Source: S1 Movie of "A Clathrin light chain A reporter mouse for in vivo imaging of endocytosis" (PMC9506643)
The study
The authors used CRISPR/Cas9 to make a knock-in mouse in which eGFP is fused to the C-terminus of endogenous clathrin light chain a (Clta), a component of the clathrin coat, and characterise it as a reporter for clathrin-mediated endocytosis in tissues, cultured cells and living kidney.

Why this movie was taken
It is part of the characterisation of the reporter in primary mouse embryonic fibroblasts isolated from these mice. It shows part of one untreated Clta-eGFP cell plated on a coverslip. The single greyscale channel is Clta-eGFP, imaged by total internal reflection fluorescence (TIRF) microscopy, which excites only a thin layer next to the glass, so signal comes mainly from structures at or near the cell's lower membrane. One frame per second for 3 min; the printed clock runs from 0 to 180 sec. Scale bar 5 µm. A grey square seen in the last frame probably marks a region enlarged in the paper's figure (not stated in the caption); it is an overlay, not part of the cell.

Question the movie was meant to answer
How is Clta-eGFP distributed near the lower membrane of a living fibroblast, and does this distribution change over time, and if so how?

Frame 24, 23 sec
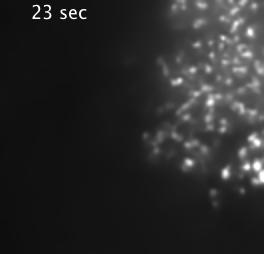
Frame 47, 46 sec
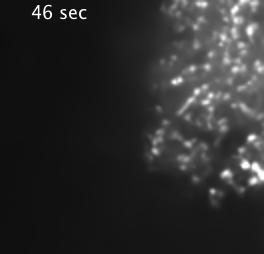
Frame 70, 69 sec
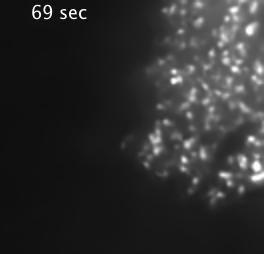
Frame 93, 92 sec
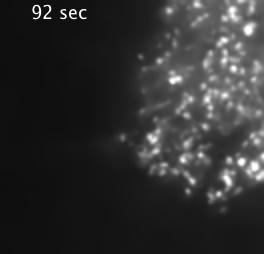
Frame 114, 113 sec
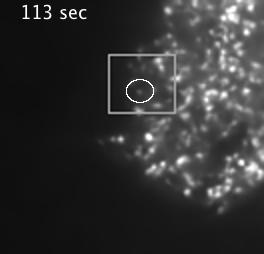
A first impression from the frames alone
A smooth clathrin arc closes into a loop about 3 µm wide around a nearly punctum-free patch. Seen: from about 61-66 s a thin curved line grows from the base of the short row; by 77 s it runs along the bottom and up the far side, enclosing a hazy area with few spots; at 82 s the far limb is brightest, and by 87 s it is fading. Not described in the notes. A continuous arc is unlike a chain of pits. Inference: it may be a looped endosomal tubule, the rim of a macropinosome or large vacuole, or the rim of a patch of membrane touching the glass.

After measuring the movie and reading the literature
A flickering clathrin rim, not a closing ring
In one mouse fibroblast a faint curved line of clathrin flickers along the edge of a dark area for about 20 seconds, but it never closes into a ring and could simply be closely spaced clathrin dots blurring together.

What made the line cannot be told from this movie: one colour, one event, one cell, no raw data, and the paper's other movies are of kidney (one opened). 

The line itself is there. Along the edge of a hazy patch facing a dark cleft, an unbroken ridge of at least 2.3 µm appears in 8 of 28 frames between 62 and 89, against 0 of 60 frames before and 1 of 28 just after; 5 of 31 recur at the end, when bright spots sit on the border. The width given, about 3 µm, is right. 

The story of a loop that grows and closes fails. No frame of 28 covers 95% of even the traced arc. The far limb is sharp at frame 72, before the bottom at 78. The top and left of the supposed ring are dots and rows present from about frame 20. Only one consecutive pair of frames has a long line in both. The haze inside does not change when the line comes, which speaks against a vacuole or a new contact patch, though no fluid marker was used. 

I favour, at about 60%, a few dim clathrin structures along the border that merge into a line. The long average has three peaks along the rim, single-frame lines are uneven, and a synthetic row of six spots 0.4 µm apart gives an equally unbroken ridge. Later, ordinary spots sit on the same border. Merging would be helped by the AI denoising named in the Methods, which can add false structure; whether this file was denoised is inferred. 

Several measurements went against me. The two limbs brighten together (r = 0.37), which only 3% of arcs placed elsewhere reach: this favours a single extended object. The bead pattern changes between four-frame averages, and averaging does not sharpen it. Rim brightness was already 12.4 in frames 2-30, so there is no clean rise. Flicker at the rim is hardly faster than that of ordinary spots. So a clathrin-bearing tubule keeps about 28%. 

The nearest paper opened, PMC11567898, shows endogenous clathrin light chain a in patches on peripheral tubulo-vesicular compartments. All that would be new is the arc's place along a cleft in this cell. The source paper speaks of puncta only; Fig 5, which shows this movie, uses other times and another box, and Fig 4 and S4 Fig cannot show it. Interest is low.

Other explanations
1) One extended clathrin-bearing tubule or recycling carrier at the rim: about 28%. For: limb co-brightening above the null (3%), clustering of long ridges in the window (8 of 28 against 0 of 60). Against: only 1 consecutive long pair, no object tracked between frames; published clathrin on such tubules is in patches. 2) Contact-edge optics without clathrin enrichment: about 6%. For: follows the border. Against: a peak, not just a step, of 11-13 grey levels on average in 62-89; mean profiles for 2-61 have no peak at the rim position. 3) Macropinosome or vacuole rim: about 3%. Against: 0 of 28 frames closed, haze unchanged. No fluid-phase marker, so a vacuole above the TIRF layer is not excluded. 4) Pure denoising invention: about 3%. Against: rim survives averaging, split halves r = 0.98 (partly carried by bright ends). Joining of real spots by the denoiser belongs to the best reading and cannot be separated from it.

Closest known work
Nearest opened: PMC11567898. Same: endogenously tagged clathrin light chain a, live, on dynamic tubulo-vesicular compartments in the cell periphery. Differs: HeLa, confocal/STED with ARF1 label, clathrin in nanodomains, no arc on a contact border. What is left as new: only the position and arc shape along a cleft in one MEF, identity unknown. PMC13522860 (opened): review of endosomal tubule clathrin, gyrating clathrin and tubular clathrin-AP-2 lattices on collagen fibres; no arc at a cleft in the passages read, and no fibres are described in this preparation. PMC11554844 (opened): clathrin as 'beads on a string' on tubules. PMC8552122 (opened): deep-learning denoising can introduce or hallucinate structure. PMC3762581, gyrating clathrin: tried, not open; known only through the review.

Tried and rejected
Growth then closure: rejected (0 of 28 closed; far limb first). Change in the enclosed haze: none. Duplicated frames: none. Laser flicker: region mean varies by 1.3 of 107 per frame. Bleaching: rim does not dim. Moving spot along the arc: no clear diagonal in the kymograph, 1 s sampling too coarse to exclude a fast one. Edge tracking: ridge and cleft edge move together weakly, r = 0.33, not decisive. My first-draft argument that averaging proves beading: weakened by a check and now called suggestive. My first-draft claim of a steady rise of the rim: withdrawn, frames 2-30 are 12.4. Long ridges listed near x 245, y 108 belong mostly to a neighbouring bright chain, not the arc.

